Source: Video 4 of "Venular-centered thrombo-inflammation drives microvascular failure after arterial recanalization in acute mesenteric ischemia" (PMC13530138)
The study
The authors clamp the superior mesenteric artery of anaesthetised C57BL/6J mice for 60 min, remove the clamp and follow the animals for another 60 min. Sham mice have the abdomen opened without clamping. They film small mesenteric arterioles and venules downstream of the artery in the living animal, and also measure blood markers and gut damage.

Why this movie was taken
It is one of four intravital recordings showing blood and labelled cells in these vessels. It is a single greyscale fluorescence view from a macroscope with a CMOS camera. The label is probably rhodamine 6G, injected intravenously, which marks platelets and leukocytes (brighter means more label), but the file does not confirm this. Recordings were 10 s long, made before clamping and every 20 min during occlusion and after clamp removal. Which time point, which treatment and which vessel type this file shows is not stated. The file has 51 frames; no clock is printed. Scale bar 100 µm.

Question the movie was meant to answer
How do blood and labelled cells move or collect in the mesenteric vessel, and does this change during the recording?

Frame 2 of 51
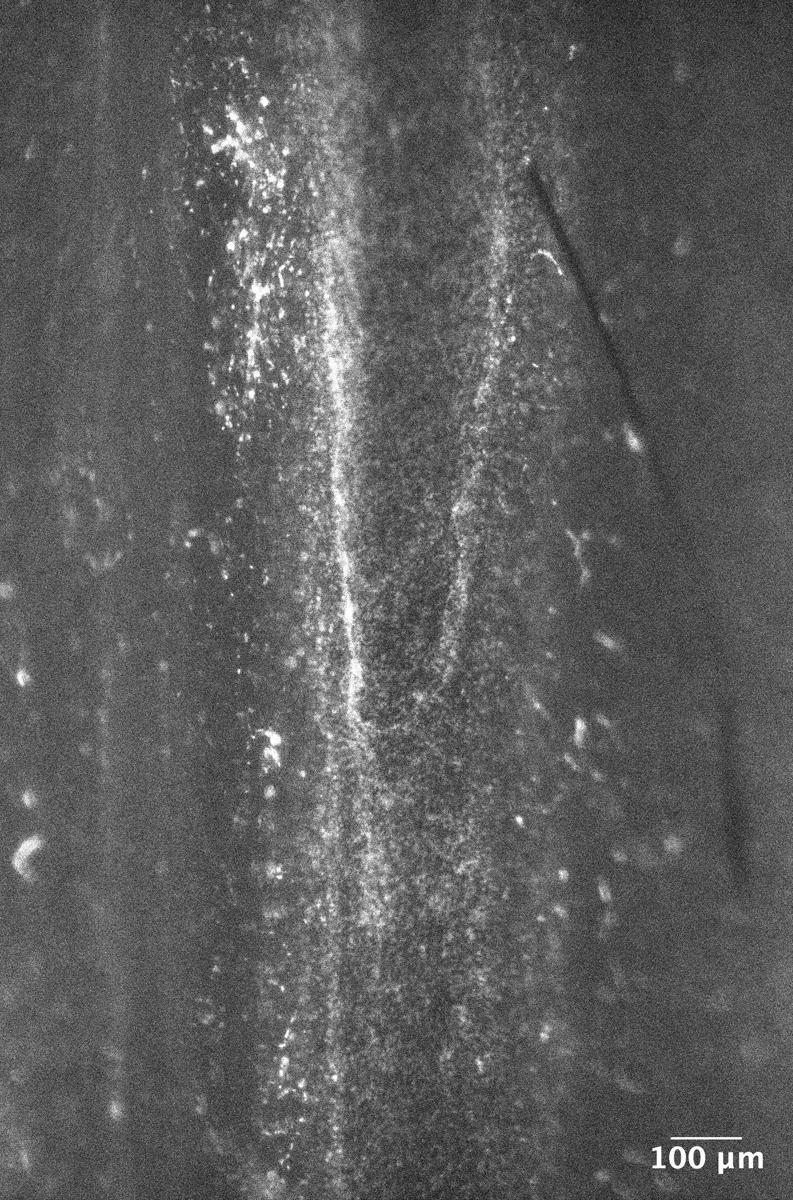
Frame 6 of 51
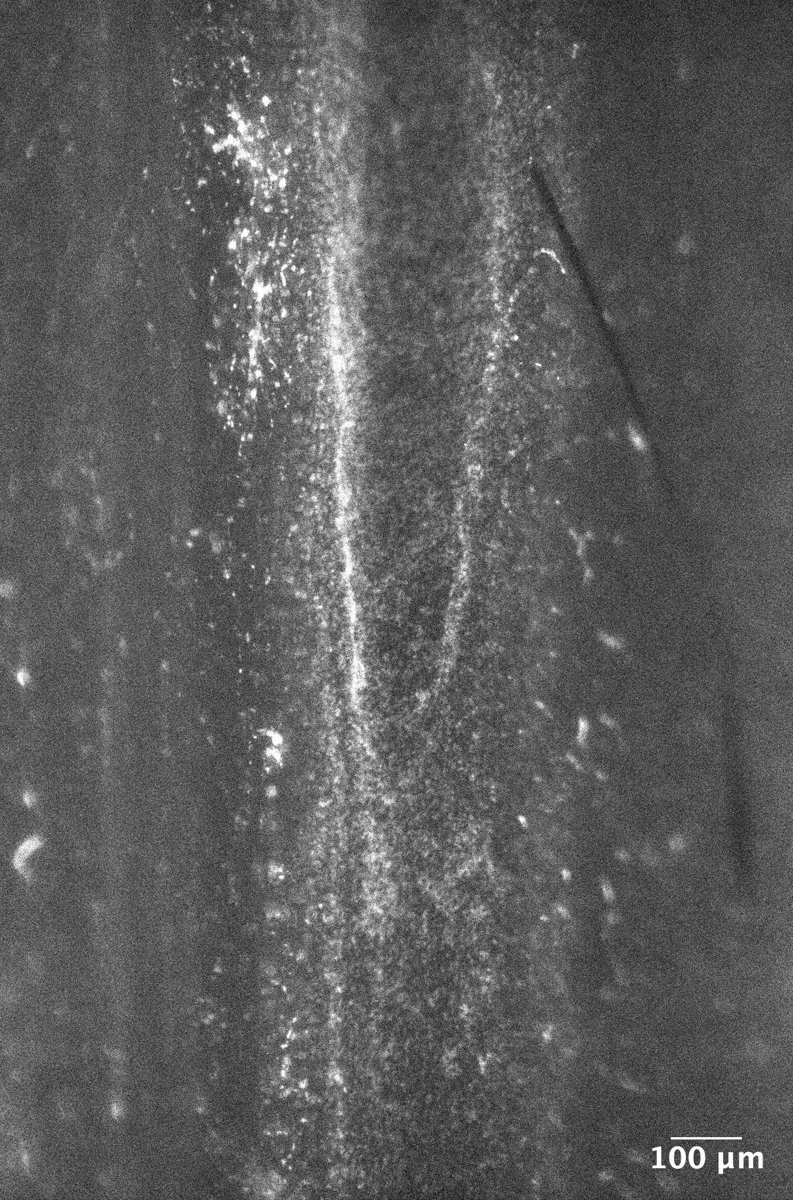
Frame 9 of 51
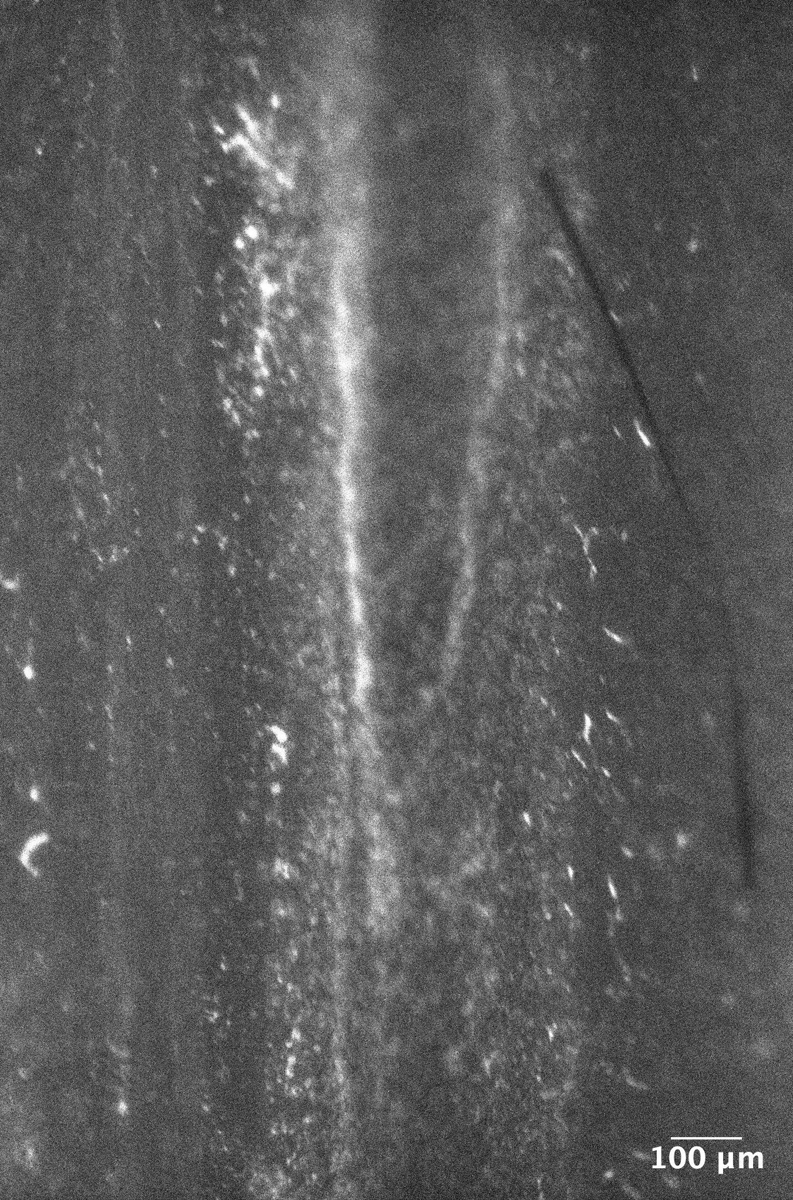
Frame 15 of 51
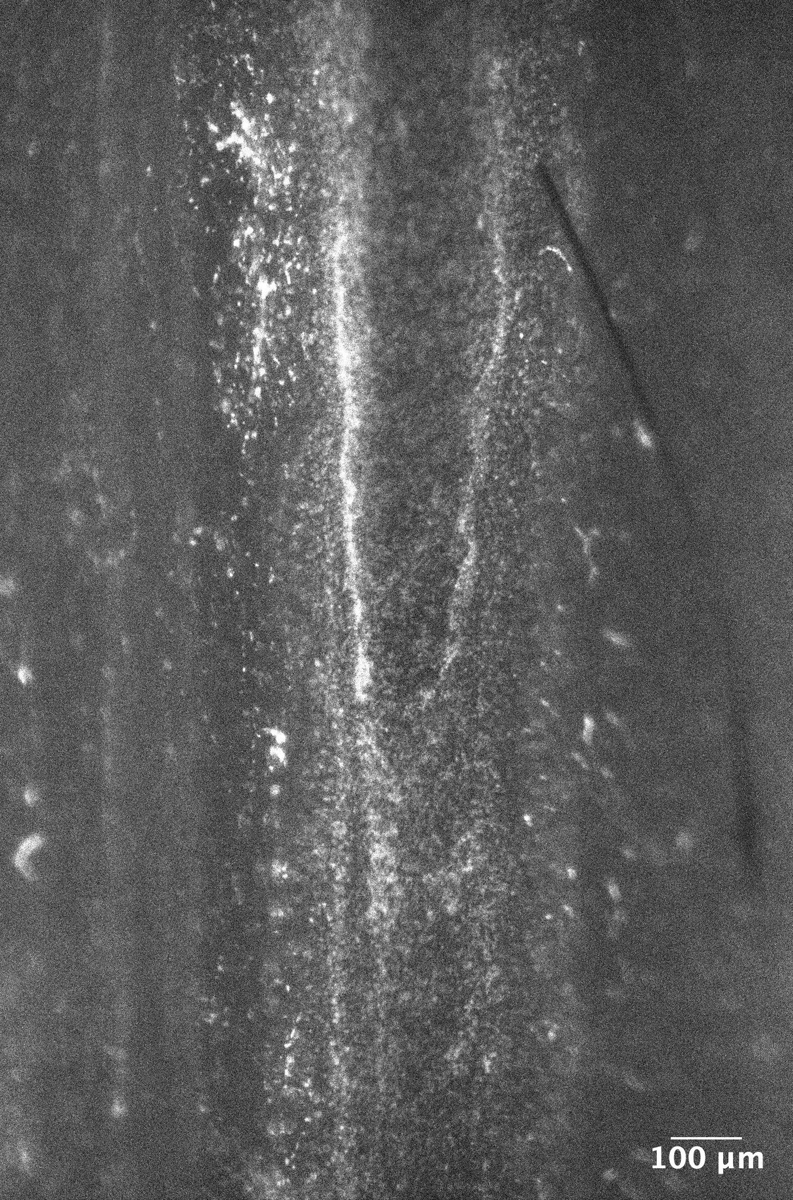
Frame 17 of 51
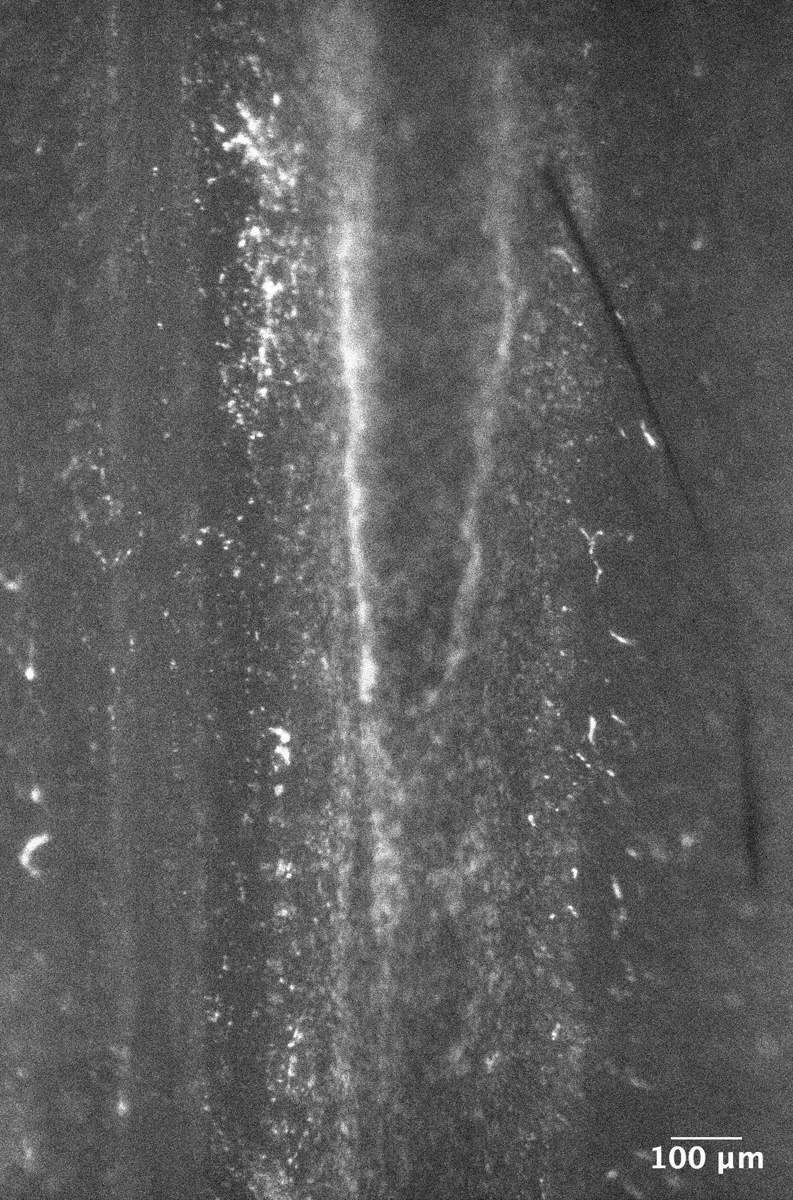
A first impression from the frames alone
The core's tip changes from a ragged V to a smooth, dark U while it recedes downstream. In the first seconds the strands converge as a V closed by a faint granular band, and grains blur the boundary. From about frame 28, and clearly by frames 42-51, the end is a rounded, sharp-edged, darker tip lying tens of micrometres farther downstream, while grains inside the core keep their places. The notes report the recession but not the sharpening and rounding. Inference: a stagnation flow may strip loose cells from the face of a packed, deformable red-cell mass, so that it rounds like a viscous or yield-stress body. A cross-linked fibrin clot would more likely stay ragged or shed pieces. This would be recanalisation by surface erosion, seen in real time.

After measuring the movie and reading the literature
A stuck blood plug loses its upstream tip
In one recording of a mouse gut vein, probably after blood supply was restored, the flow-facing edge of a motionless plug of blood retreats by about 70 micrometres, while its apparent change to a darker tip comes from brighter cells arriving around it rather than from the plug itself.

What could not be tested comes first: one label, no depth and one 10 s movie cannot tell what the plug is made of or whether the loss lasts. The evidence is one plug in one movie; no other movie shows a retreat (0 of 3).

A mesenteric venule contains a label-poor plug bordered by bright strands. The first reader saw its upstream tip turn from a ragged V into a smooth, dark U while moving downstream, and proposed that flow was eroding a soft red-cell mass.

The retreat is seen. The border of the still region, mapped by grain texture and not brightness, moved from y=710 to y=662, about 69 µm; a grey threshold gave about 74 µm. The interior moved no more than one pixel, and a bright spot beside the old tip stayed put. Drift, focus change and a sliding plug do not explain this.

The change in look is largely something else. The core does not darken (83-86 grey); the blood outside rises from 97 to about 120-125. A smooth U made from the first frames' textures scores as ragged as the real early tip (12.4 vs 13.9 px). Later windows are somewhat rougher than their controls, outside the control range only in frames 10-16. The motion-defined edge begins blunt, not V-shaped.

Loss of material at the upstream face is my best reading (about 60%), but the cause is untested. Three results go against it or weaken it. Old texture partly persists where the front has passed, as it would if labelled cells slid over a surviving tip (about 25%). The thresholded core area rises before it falls. A sham arteriole also shows fixed texture in its lumen, so still texture alone does not prove still blood.

Neither probable sham shows a plug. The probable ischaemic-phase movie has a smooth U-ended core in still blood, so a round tip need not signal ongoing erosion.

The paper describes stable, enlarging thrombi that restored flow did not clear. I found no retreating face in the text and captions read or in the supplements, all opened. Figures 4C and 5A were not available to view. The nearest other paper opened describes packed red cells after kidney ischaemia.

What survives is modest: the upstream edge of one plug retreated. Recanalisation, red-cell composition and yield-stress rounding are not shown.

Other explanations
1. A layer of labelled cells slides over or under a tip that is still there (about 25%). For: early texture persists after the front passes (correlation 0.39-0.54 at frames 43-48, above the null 97.5% limit in all three patches; at frames 50-51 above it in one of three). Moving cells on top would also lower the lag-5 correlation, so the motion map alone cannot exclude this. Against: other lumen regions also keep static texture (0.16-0.42), so wall cells could explain it; the late edge is steep. Needs depth sectioning; not run.
2. Compression of the plug (about 7%). Against: no displacement in the core to y=640; the last ~20-50 px cannot be tracked once the front passes.
3. Focus drift or movement (below 3%). Against: core texture contrast 9.7-12.0, sharpness stable outside breathing frames, fixed spot beside the tip. Registration regions differ by up to about 6 px sideways, but the core itself shows 0±1 px.
4. Whole plug translating (below 2%): excluded by the fixed grains.
5. Contrast alone (below 3% for the recession): the motion-defined edge moves. Contrast is the explanation of the 'darker' core and sufficient for raggedness in frames 2-8.
6. Viscous or yield-stress rounding by stagnation flow: untested. A smooth U exists in the static movie, which weighs against needing ongoing flow, though it may have been shaped earlier.

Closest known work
Nearest opened: PMC13530138 (source paper). Same movie and plug, described as stable; left as new is the retreat of its upstream edge in this one recording.
PMC10519276 (opened, passages): packed red cells trapped after kidney ischaemia-reperfusion, attributed to obstructed venous drainage. Same kind of stasis, different organ; no moving tip in the passages read.
PMC4707866 (title and opening only): model of clot dissolution under flow with tPA.
PMC5501595 (title and opening only): clotting and lysis fronts in plasma in vitro.
PMC11106319 (title and opening only): coagulation clots weaker than platelet clots; no in vivo tip.
Eight searches returned no intravital record of a venular plug tip retreating in seconds; they match titles and abstracts only, so this is weak evidence.

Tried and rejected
Fast right lumen: lag-1 peaks at 10-13 px/frame, correlation 0.16-0.25, not reproduced at lags 2 and 4 (an earlier run gave 5-13 or 0.8), so no flow speed is claimed. Grains near the tip: lags disagree, so no acceleration is claimed. Parabola curvature: unstable at low contrast. Core area: non-monotonic and threshold-dependent. Residual-texture test for an overlaid layer: partly against erosion, inconclusive. First registration and first synthetic control crashed, rerun. Same mouse or field in MOESM10: not determined.

